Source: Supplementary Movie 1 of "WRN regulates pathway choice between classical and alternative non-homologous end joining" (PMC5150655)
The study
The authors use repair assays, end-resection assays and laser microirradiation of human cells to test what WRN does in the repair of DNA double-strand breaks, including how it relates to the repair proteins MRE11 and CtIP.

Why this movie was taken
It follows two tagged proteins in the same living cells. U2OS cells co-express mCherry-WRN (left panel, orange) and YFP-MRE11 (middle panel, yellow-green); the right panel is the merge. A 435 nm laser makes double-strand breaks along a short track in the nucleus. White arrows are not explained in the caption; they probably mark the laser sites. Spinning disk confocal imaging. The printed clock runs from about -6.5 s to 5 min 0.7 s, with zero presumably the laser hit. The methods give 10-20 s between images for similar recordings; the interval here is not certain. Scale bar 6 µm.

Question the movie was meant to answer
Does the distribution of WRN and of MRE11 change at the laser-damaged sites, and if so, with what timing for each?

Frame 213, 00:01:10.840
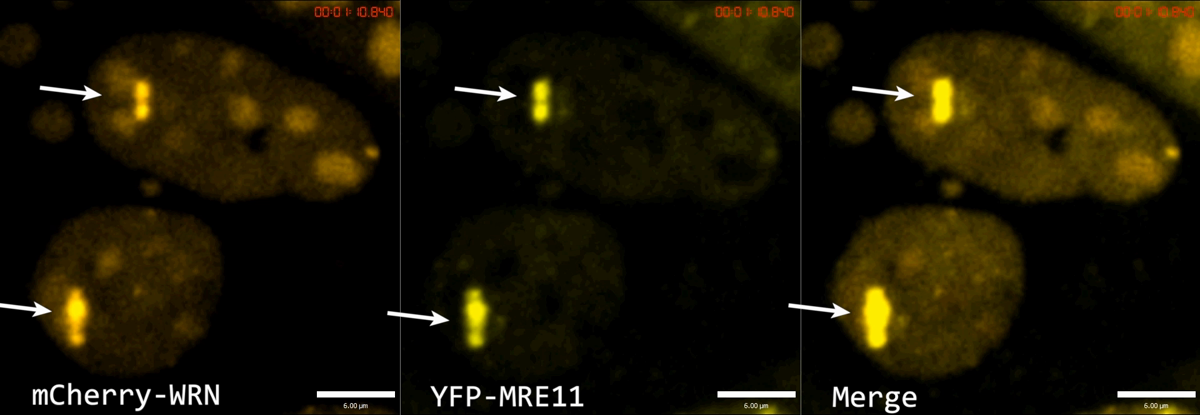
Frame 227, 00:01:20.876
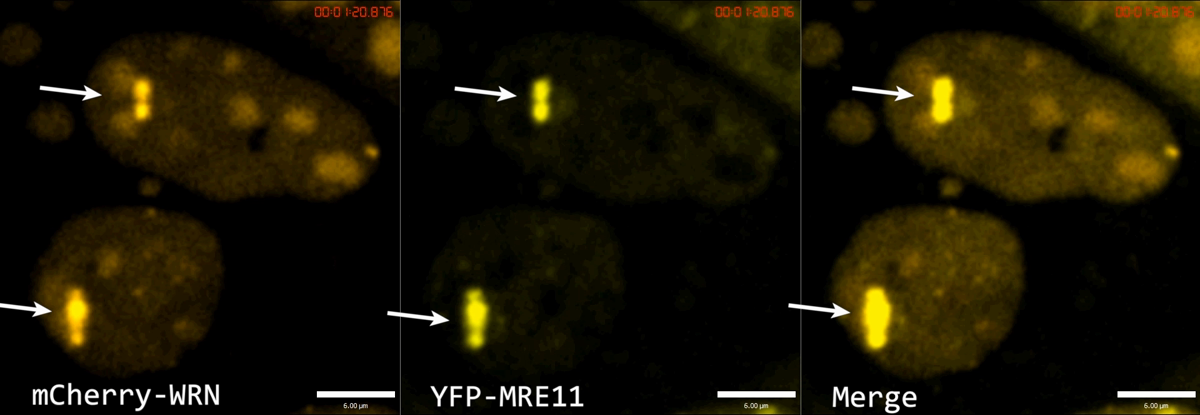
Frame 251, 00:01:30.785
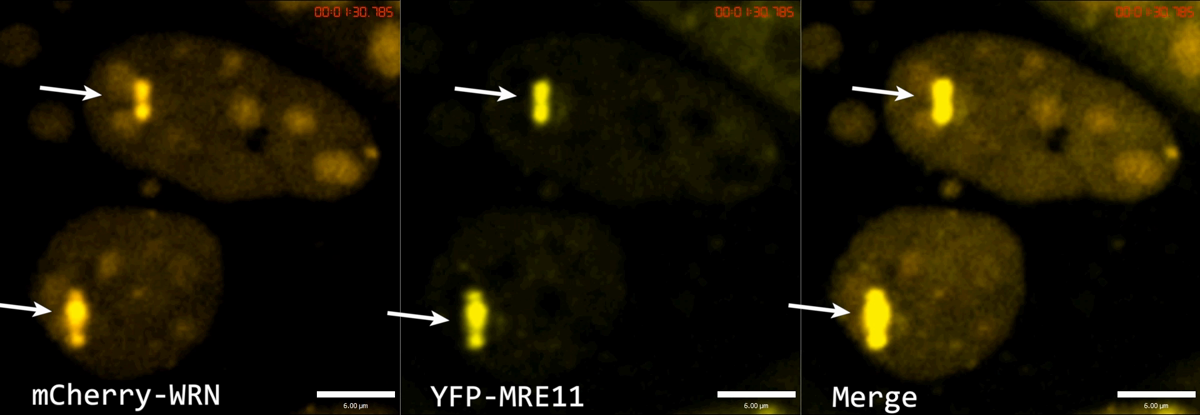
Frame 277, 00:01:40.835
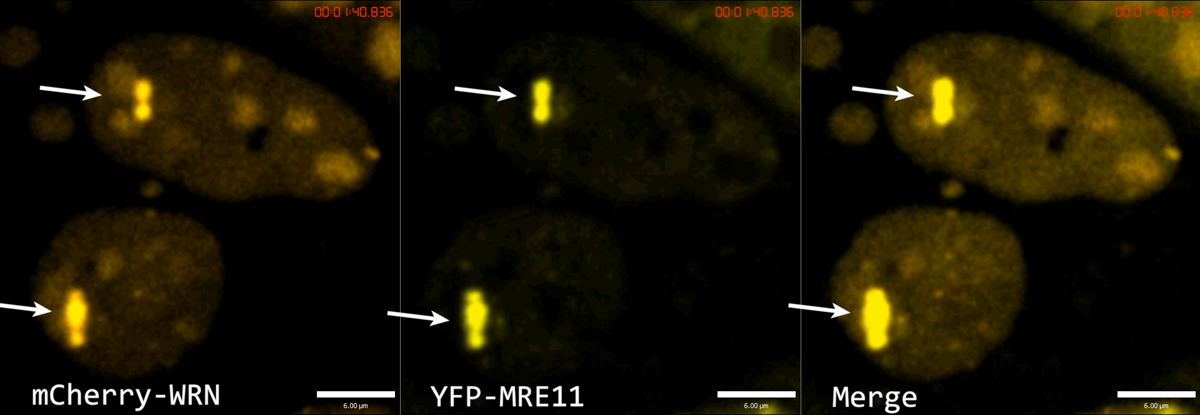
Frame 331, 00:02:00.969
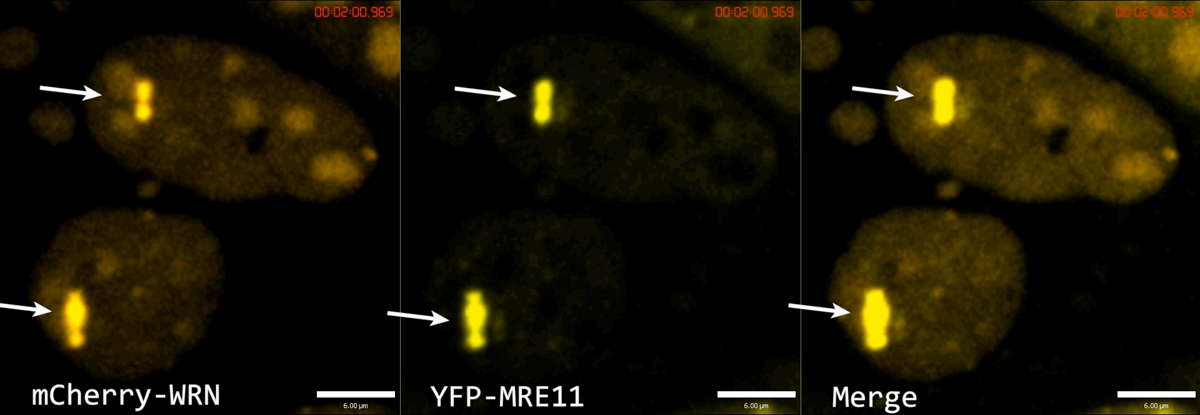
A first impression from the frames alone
WRN has a second, slow accumulation phase that continues after MRE11 has levelled off. Seen: WRN rises fast to about 20-30 s and then climbs slowly to the end in both nuclei. The WRN-poor gap between the two beads of the elongated nucleus fills while still below the display limit. MRE11 levels off by about 150-170 s and its bright area shrinks slightly in the rounder nucleus. Known: other recordings report WRN reaching a plateau by about 30 s, and WRN can act on DNA ends, on single-stranded DNA with RPA, and with DNA2. Inference: a fast phase on initial ends may be followed by a slow phase on substrates made later, such as resected or unwound DNA, or on newly modified chromatin. A second phase made by repair itself would be more informative than first-arrival order. Simpler alternatives are slow supply of WRN from a large reserve and overexpression.

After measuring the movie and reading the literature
WRN's slow climb at breaks: already plotted
After a fast arrival at laser-cut DNA, the repair protein WRN clearly kept building up in one of the two cells filmed here; the paper's own graph already shows such a slow rise, and fading and display clipping prevent a fair comparison with MRE11.

The claim needs three things: a continuing WRN rise, a distinct second phase, and a real end to MRE11 loading. The first holds in one of the two nuclei; the second failed a fair test; the third cannot be decided.

WRN in the elongated nucleus rises 14 % per minute from 30 to 120 s and 3.5 % per minute afterwards. A nearly unclipped rim beside the track rises from 41.7 at 120 s to 66.7 at 296 s, and the gap between beads fills before approaching the display ceiling from about 200 s. In the rounder nucleus the track is clipped and the rim is flat in raw data, rising only after bleach correction. Bleed-through is unlikely, since free mCherry stays flat under a saturating MRE11 track in Movie 2.

A slow rise is not yet a second phase. Rims chosen by final brightness favoured two rates, but rims fixed by distance from the early track did not, in 0 of 4 raw cases. The bead gap and Movie 5 favour two rates. Across movies the raw slow rise appears in 2 of 4 cells; Movie 3 is flat, but general fading makes it inconclusive.

MRE11 levels in the displayed data, yet YFP in the unirradiated cell drops to 28 %, mCherry to 74 %, and many pixels are clipped. Corrected MRE11 keeps rising in the elongated nucleus; in the rounder one the answer depends on the unknown black level. The paper's averages do show MRE11 levelling.

The source paper already plots the slow WRN climb: Fig. 3b, 48 cells, from about 12,400 at 20 s to 18,400 at 300 s, without comment in the passages read. Helicase-dead K577M and R993A climb too, so WRN helicase activity is not required. Fig. 4e's inset, the matched experiment with 14 cells, shows both proteins reaching a plateau and declining slightly together, against the claim. PMC3927811 reports a 30 s plateau, measured only to 60 s.

The cause is untested. Nucleoli do not drain more than an unirradiated cell in the nucleus that climbs, so nucleolar supply is not supported. I favour continued slow filling with mixed binding rates, differing between cells (inference, about 45 %). Resection-made substrate remains possible (about 15 %); no marker, block or cell-cycle label tests it here. This is mostly an ordinary, already plotted curve.

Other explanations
(1) Loading on later repair substrates (resected or unwound DNA), about 15 %. For: WRN works with DNA2 and RPA (abstracts); GFP-CtIP also rises over minutes (Fig. 4g). Against: K577M still climbs about 8,000 to 13,000 from 20 to 300 s (read by eye), so WRN helicase activity is not required; Fig. 5 finds WRN depletion increases resection, and is measured hours after damage, so it does not test this. No resection marker or block is present.
(2) Display effects (clipping, bead blur, one continuing curve mistaken for two phases), about 30 %. For: geometric rims need one rate only; the rounder nucleus is flat in raw data. Against: nearly unclipped rim of the elongated nucleus and Movie 5 rise; Fig. 3b shows fast-then-slow in 48 cells.
(3) YFP bleed-through, about 3 %: contradicted by Movie 2.
(4) Focus change, about 7 %: lateral shifts under about 3 px; axial focus cannot be measured.

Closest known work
Nearest: PMC5150655 (source, opened), Fig. 3b: same fast-then-slow WRN curve; only the direct WRN/MRE11 timing comparison would be new, and that is not supported. PMC3927811 (opened): EGFP-WRN, 435 nm laser, HeLa; plateau stated at 30 s, quantified to 60 s; cites Lan et al. for a plateau within 3 min. PMC8590104 (opened): mCherry-WRN in U2OS, 10 s for 5 min; CDK2 inhibition raises the endpoint 1.5-fold and enlarges the area; its curves could not be viewed. PMC4605295, PMC5030094 (abstracts only): WRN with DNA2 and RPA in resection; no recruitment kinetics in the abstract.

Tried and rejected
Two-rate fits on rims chosen by final brightness: withdrawn as main evidence after geometric rims gave no gain. Nucleolar supply as cause: tested and not matched to the climb. 'MRE11 keeps rising in both nuclei for every black level': withdrawn, as it fails in the rounder nucleus at offset 30. Area above threshold: dominated by clipping. Movie 3 as a clean negative: withdrawn because of fading. First registration script failed. Five literature searches found no named second WRN phase. Cannot be run here: resection block, cell-cycle sorting, raw unsaturated data.

